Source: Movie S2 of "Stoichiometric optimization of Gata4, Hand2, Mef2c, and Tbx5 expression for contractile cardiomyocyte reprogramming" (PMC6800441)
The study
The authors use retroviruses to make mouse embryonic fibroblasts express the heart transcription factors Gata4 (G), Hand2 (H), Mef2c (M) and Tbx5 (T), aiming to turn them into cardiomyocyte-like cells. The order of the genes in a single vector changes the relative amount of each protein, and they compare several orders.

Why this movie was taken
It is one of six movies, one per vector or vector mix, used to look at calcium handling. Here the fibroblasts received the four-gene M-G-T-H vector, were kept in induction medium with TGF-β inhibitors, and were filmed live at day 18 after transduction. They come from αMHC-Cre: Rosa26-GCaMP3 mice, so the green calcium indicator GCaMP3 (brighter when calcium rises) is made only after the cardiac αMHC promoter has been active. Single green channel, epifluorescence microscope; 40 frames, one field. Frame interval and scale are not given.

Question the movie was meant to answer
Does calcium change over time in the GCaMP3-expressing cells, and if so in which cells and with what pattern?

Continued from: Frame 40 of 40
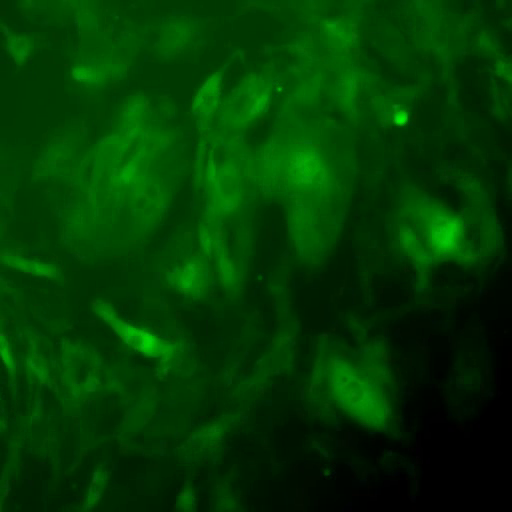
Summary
Gata4, Hand2, Mef2c and Tbx5 push these fibroblasts toward a cardiac fate, and cells that have activated αMHC carry GCaMP3. In cardiomyocytes, calcium entry triggers store release, then SERCA and sodium-calcium exchange clear it. In other work on fibroblasts reprogrammed with cardiac factors, blocking L-type channels slowed such transients (PMC4579788). Here many reporter cells repeatedly raise and clear calcium, so at least part of such a cycle probably works. The frames do not identify its channels or pumps, and non-excitable cells can also oscillate spontaneously through IP3 receptors (PMC10750190).

The oval cell peaked strongly at frames 1, 5, 8, 30 and 34, with partial rises at 12, 17 and 22. The broad cell rose near frames 4, 8, 13, 16, 21, 25 and 28, then at 35 and more weakly at 40. Several cells kept steady rhythms of their own: a slender central cell about every six frames, a patch at the top about every five, and the upper-right cell every three from frames 8 to 29. The rounded cell's body stayed mostly bright. No common beat emerged. Outlines persisted without drift, and the field dimmed only gradually, by about a seventh, so cell loss, movement or bleaching cannot explain the transients.

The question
Yes: GCaMP3 signal changes over time in many cells, most clearly the oval cell (high at 1, 5, 8, 30 and 34; low at 9, 28 and 40) and the broad cell (high at 21, 25 and 28; low at 23 and 30). The pattern is repeated, cell-by-cell transients. Shared rises, as at frame 8, are no more common than independent rhythms would give, and signals from fifteen cells and patches are on average uncorrelated. The movie answers clearly whether and where calcium changes, but only partly with what pattern: peaks often last one frame, so beats are missed, and true rates are unknown without the frame interval. It does not show contraction, maturity or whether M-G-T-H outperforms other vectors.

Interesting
The oval and broad cells seem to pause. The oval cell's apparent pause contains partial rises at frames 17 and 22, four to five frames apart like its other signals, so much of it is probably transients peaking between frames. GCaMP3 signal decays in about a quarter of a second in beating neonatal heart cells (PMC4630588), so sparse frames could easily miss a beat. The broad cell's gap from 28 to 35 could be one skipped or one unseen beat. My confidence in true pauses is low. Faster imaging with voltage recording would decide, and caffeine pulses during a real pause would separate a missing trigger from empty stores.

Touching or overlapping cells often fire separately, as when the oval cell's right neighbour brightened at frames 15 and 28 without recruiting it. Gap junctions may be sparse, or the cells may lie at different depths. My confidence is moderate. Connexin-43 staining, dye transfer and stimulation of one cell would test this.

The broad cell's left flank brightens as its centre falls at frames 2, 6, 14 and 26, but with the centre at 16 and 35 and alone at 32. Separate timing of this kind makes an overlapping cell likeliest, though a separate calcium compartment remains possible. My confidence is moderate. Confocal imaging with membrane and nuclear markers would decide, and would also test for nuclear calcium signal in the bright centre.

